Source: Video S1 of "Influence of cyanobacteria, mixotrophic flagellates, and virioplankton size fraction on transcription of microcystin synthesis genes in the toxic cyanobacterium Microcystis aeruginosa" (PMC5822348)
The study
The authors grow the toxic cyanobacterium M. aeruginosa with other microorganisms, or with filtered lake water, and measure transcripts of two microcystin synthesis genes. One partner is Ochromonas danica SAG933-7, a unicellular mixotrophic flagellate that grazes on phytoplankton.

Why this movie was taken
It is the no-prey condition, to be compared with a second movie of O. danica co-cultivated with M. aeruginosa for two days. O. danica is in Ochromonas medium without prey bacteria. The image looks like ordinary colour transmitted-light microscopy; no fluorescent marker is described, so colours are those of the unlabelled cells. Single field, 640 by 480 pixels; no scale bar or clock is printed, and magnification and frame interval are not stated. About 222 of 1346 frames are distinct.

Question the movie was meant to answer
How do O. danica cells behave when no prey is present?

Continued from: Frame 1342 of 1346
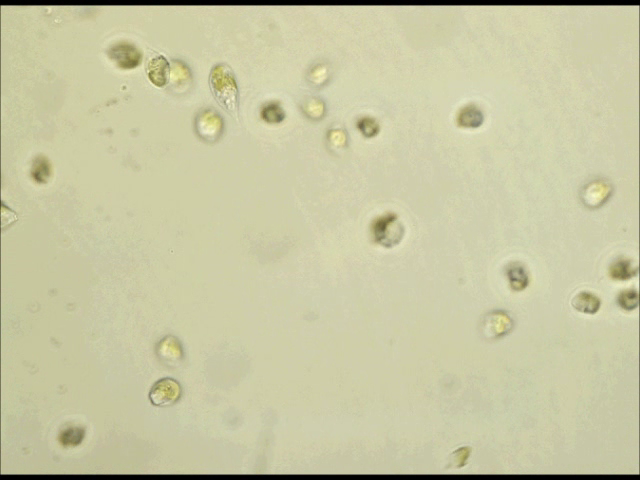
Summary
*Ochromonas danica* cells are wall-less flagellates. Their plastid-bearing front usually leads and their clear, narrow end trails, as expected if a front flagellum pulls the body; no flagellum is resolved. Times are frame numbers, since the frame interval is unknown.

Seventeen cells keep their places from frame 1 to 1342, while roughly 10 to 20 others at a time swim across and are replaced, with no steady rise or fall. Among the settled cells, one slips by about a quarter of its width by frame 1000 and another turns on the spot near 800. Swimmers steer individually, including sharp turns at frames 169–202 and 1000–1021. Some cells switch state. A tear-shaped cell in the upper group swings around one settled neighbour with its tail kept toward it (115–145), stays until about 349, then swims off. One bulky vacuolated cell, followed from about 103 until it leaves at about 922, swims, rolls almost in place (about 283–352, 499–571 and 679–742), and swims again; others of this type cross the field (868–967) or pause and leave (1045–1150). A large tapered cell enters front first at about 817, lingers in the upper group, keeps its tail on or at the edge of a settled neighbour from about 976 to 1189, shifts toward its tail by 1204, uncovers that neighbour intact by 1267, and swims away plastid-first by 1342. Resolved overlaps leave settled cells intact, so most were probably crossings at different depths. No capture is visible.

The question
The movie answers this largely. Without prey, many *O. danica* cells keep swimming on independent headings (169–214, 967–1045), as the authors' legend says: the cells are highly motile when prey bacteria are absent. Some pause, roll or linger before moving on (283–352, 499–895, 976–1342), and others remain settled throughout (compare 1, 556, 988, 1342), so "highly motile" describes part of the population. Swimmers show no lasting aggregation, pursuit or visible engulfment.

The companion movie with *M. aeruginosa* looks quite different: a few flagellates, some with dark rounded bodies inside, stay in place among many small round cells. Its legend says that they are attached and spin the prey in a flagellar current. The contrast fits a shift from cruising to attached feeding when prey is present, but the two recordings differ in framing and density, and neither is replicated here, so prey cannot be shown as the cause. Without a scale or frame interval, true speeds are unavailable. Feeding currents and uptake of dissolved nutrients or tiny particles could not be detected.

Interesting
First, cells may hold on temporarily by the tail even without prey. Three do something like it: the tear-shaped cell (1–349), the large tapered cell (976–1189) and a lower-left cell whose tail tip hardly moves while its body swings about 70 degrees (994–1033). The first two use the same settled neighbour, or the glass beside it. Holding could convert swimming thrust into a feeding current, the mode described for the prey movie. Confidence is moderate for prolonged holding and low for attachment. High-speed phase contrast with tracer beads would show the flagellum, any stalk and the flow.

Second, seventeen cells stay settled at what look like two focal levels. They could be anchored, resting or damaged, or adhering to both glass surfaces. I am confident that they stay put, but not why. Focus stacks, a viability dye and longer tracking, including in a deeper chamber, would separate these.

Third, bulky vacuolated cells alternate rolling with sustained swimming. In the related *Poterioochromonas malhamensis*, cells fed dissolved organic carbon are larger and carry one vacuole of storage glucan filling over two thirds of the cell (PMC9147812), so these may be the best-stocked cells. Changed beating or brief holding could explain the switch. Confidence is high that one cell switches, low for the cause. Single-cell tracking with flagellar imaging and a storage-glucan stain would test this.

